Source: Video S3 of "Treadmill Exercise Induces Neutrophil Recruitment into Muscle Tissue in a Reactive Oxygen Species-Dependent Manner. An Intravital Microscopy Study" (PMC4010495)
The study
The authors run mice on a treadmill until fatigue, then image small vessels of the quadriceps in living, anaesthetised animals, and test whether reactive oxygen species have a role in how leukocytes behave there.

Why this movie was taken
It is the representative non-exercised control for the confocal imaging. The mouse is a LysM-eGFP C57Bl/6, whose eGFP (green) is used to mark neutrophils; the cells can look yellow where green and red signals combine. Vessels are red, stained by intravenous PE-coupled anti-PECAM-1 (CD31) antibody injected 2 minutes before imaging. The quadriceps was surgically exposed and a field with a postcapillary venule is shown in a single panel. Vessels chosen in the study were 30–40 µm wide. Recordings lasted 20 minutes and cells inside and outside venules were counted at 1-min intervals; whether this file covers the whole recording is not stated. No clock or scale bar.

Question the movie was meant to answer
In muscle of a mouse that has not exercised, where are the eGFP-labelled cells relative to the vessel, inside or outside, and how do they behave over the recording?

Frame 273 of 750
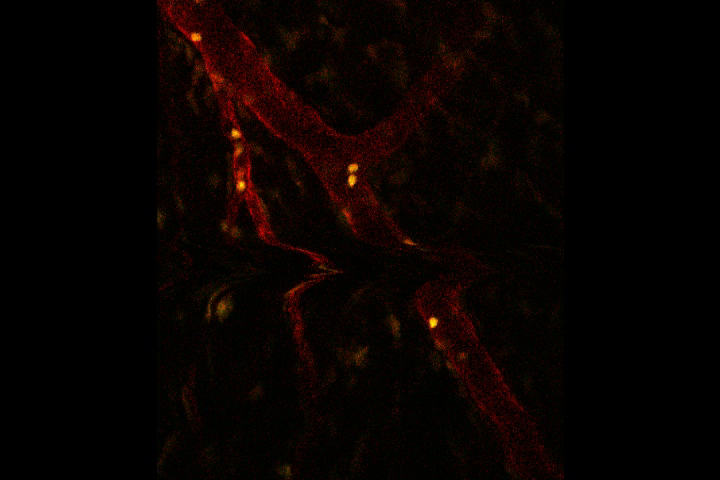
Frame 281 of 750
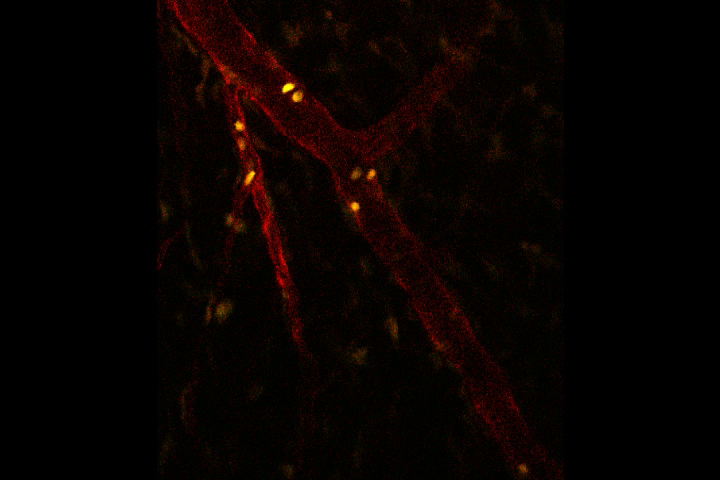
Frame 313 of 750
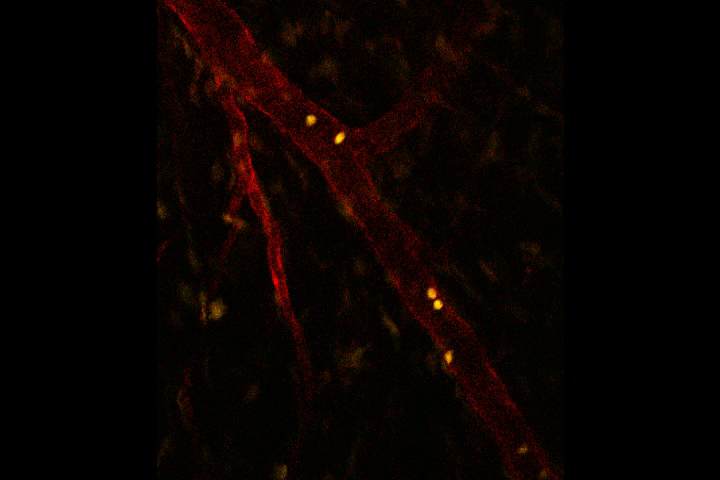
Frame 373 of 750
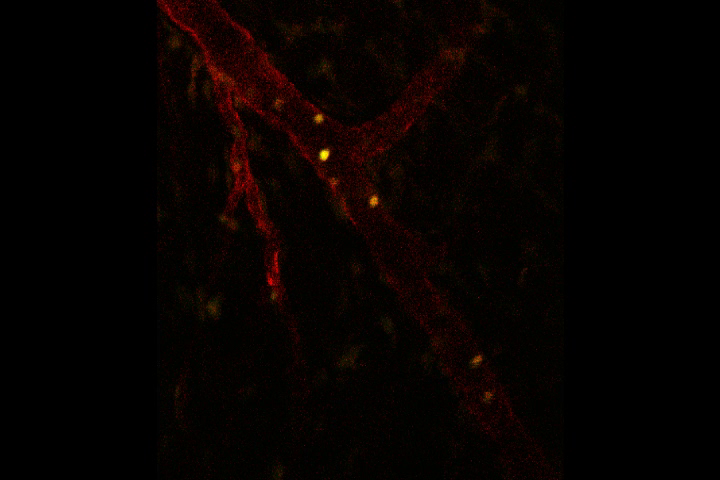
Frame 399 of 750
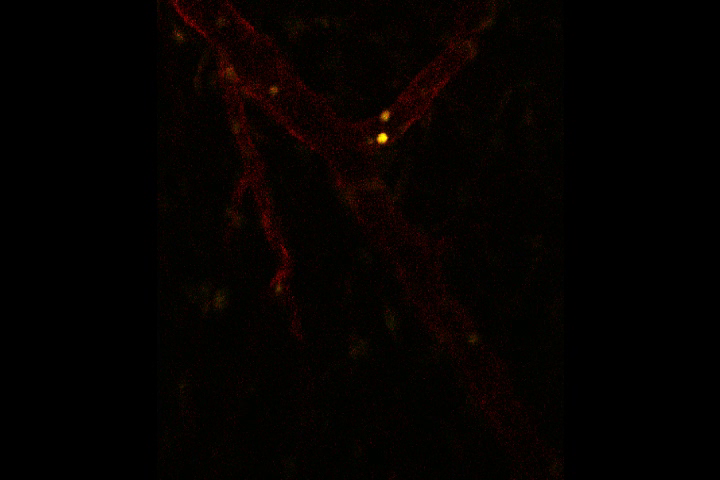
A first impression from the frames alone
A dim cell creeps along the narrow branch and meets another dim body at the mouth. A weakly eGFP-positive elongated cell stays near one place until about frame 241. It then shifts toward the trunk by about four cell lengths while bright neutrophils pass it and the bodies beside the fork do not move. By 585-594 it and the dim body at the mouth look like one close, elongated pair, and the mouth body had earlier shifted toward it. Opposed movement against fixed landmarks argues against simple drift. It is roughly a hundred times slower than the rollers. Intravascular crawling is known for neutrophils and patrolling monocytes. The slow pace and weak eGFP (inference) equally allow a perivascular macrophage moving along the outside of the wall. Continuity is uncertain across the focus change near 571.

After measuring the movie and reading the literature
Dim cell creeps along a small muscle vessel
In one resting mouse muscle, a faintly labelled immune cell stays nearly still in a side vessel for the first third of the movie, then creeps about four cell lengths towards the larger vessel while another faint body at the junction moves the opposite way; whether the cell is inside or outside the vessel is not settled.

The decisive test of compartment, a z-stack with a plasma dye, cannot be run on this file, and the nearest substitute went partly against a luminal position. What can be shown is the movement.

A small vessel joins the trunk venule at upper left and holds a faint eGFP-positive cell (A). The muscle drifts about 49 px, so I registered every distinct scan to the vessel. A is almost still early on (net -4 px over 3-145; -0.05 +/- 0.05 px per scan over 150-251). It then goes 39 px, about four of its own widths, towards the trunk by frame 569, with a slower spell at 372-457. Six of six landmarks shift no more than 1.5 px in y and 2.4 px in x, and a fixed band in A's path moves 0.5 px. A neighbouring dim cell, B, makes its main move while A slows and nearly stops when A resumes. Tissue stretch cannot readily produce that.

The meeting is partly right. Of two bodies at the mouth, the left moves 10.5 px towards A over 457-569 and the right stays. After the focus change a close pair is seen at 589-615; that these are the same cells is inferred, and attraction is untested.

The contrast with bright neutrophils does not hold in general: three of three tracked bright cells creep along this branch in the same direction at -0.61 to -1.04 px per scan. A is dimmer than the two measured.

Inside or outside? Before frame 430, A is within the wall in 39 of 39 usable scans, but central in only 12. From 430 it lies beyond the left half-maximum in 10 of 23. Colour does not separate the compartments. I favour slow crawling inside the vessel at about 50%, with an outer-wall cell at about 30%. Neutrophil or monocyte cannot be told.

If the file spans 20 minutes and the trunk is 30-40 um wide, A covers 25-37 um at about 3-4.5 um/min, slower than listed microvessel patrolling though similar in displacement. Baseline neutrophil crawling is known in unchallenged kidney. The paper's text and Figures 3-6 count rolling, adhesion and transmigration and show no such track. In the exercised movie one bright body creeps similarly, but no dim counterpart was found. This is a well-measured single example of familiar behaviour, in one animal.

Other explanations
1. Perivascular macrophage or other cell on the outer wall, ~30%. For: 10 of 23 late scans outside the left wall half-maximum, dim, slow, and a second dim body moves the opposite way. Against: the beside-vessel tissue bodies measured do not move; A's speed matches bright crawlers. The red/green ratio does not separate them (A 1.6, tissue bodies 1.5-2.3, trunk cells 0.9-2.1; saturation and bleed-through).
2. Cell within or crossing the wall, ~12%. For: its shift from inner-left to wall edge. Against: never detached from the vessel.
3. Several cells in turn, ~5%. For: bright cells overlap A near 255, 305, 457. Against: one dim band continues on both sides of each overlap.
4. Drift, shear or focus change, ~3%. Against: 6 of 6 landmarks, fixed band at s~46, independent A and B.
Onset coincides with a bright cell arriving at 251-259; one event, cause untested.

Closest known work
Nearest: PMC6916672 (passages opened). Same: neutrophils adhere, scan and crawl in CD31-stained microvessels of unchallenged tissue. Differs: kidney, Ly6G-identified; here quadriceps, dim LysM-eGFP, compartment unknown.
PMC5742122 (passages opened): patrolling monocytes in healthy vessels, with or against flow; kidney displacement ~28 um in ~540 s, like A's 25-37 um over ~51 scans; but listed microvessel speeds are ~9-17 um/min against ~3-4.5 here.
PMC3603207 (passages opened): Mac-1/ICAM-1 intraluminal crawling in cremaster, chemokine-driven.
PMC8435793 (passages opened): LysM-EGFP phagocytes in infected ear.
PMC5946803 (abstract only): perivascular macrophages sessile in tumours.
Left as new: one measured stop-then-go track of a dim cell with an opposed neighbour in resting quadriceps.

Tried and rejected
My first reading that A never lies outside the wall: withdrawn after a scan-by-scan test. 'About 30 scans over the lumen centre': withdrawn, 12 of 39 early scans are in the middle third. Red/green ratio as an inside/outside test: not discriminating. 'A hundred times slower than the rollers': roller speed not measurable at this scan interval, and 3 of 3 tracked bright creepers are about as slow. First registration hit its limit and was redone. Assigning the two dim bands that diverge after ~700 to A and the mouth body: not traceable.

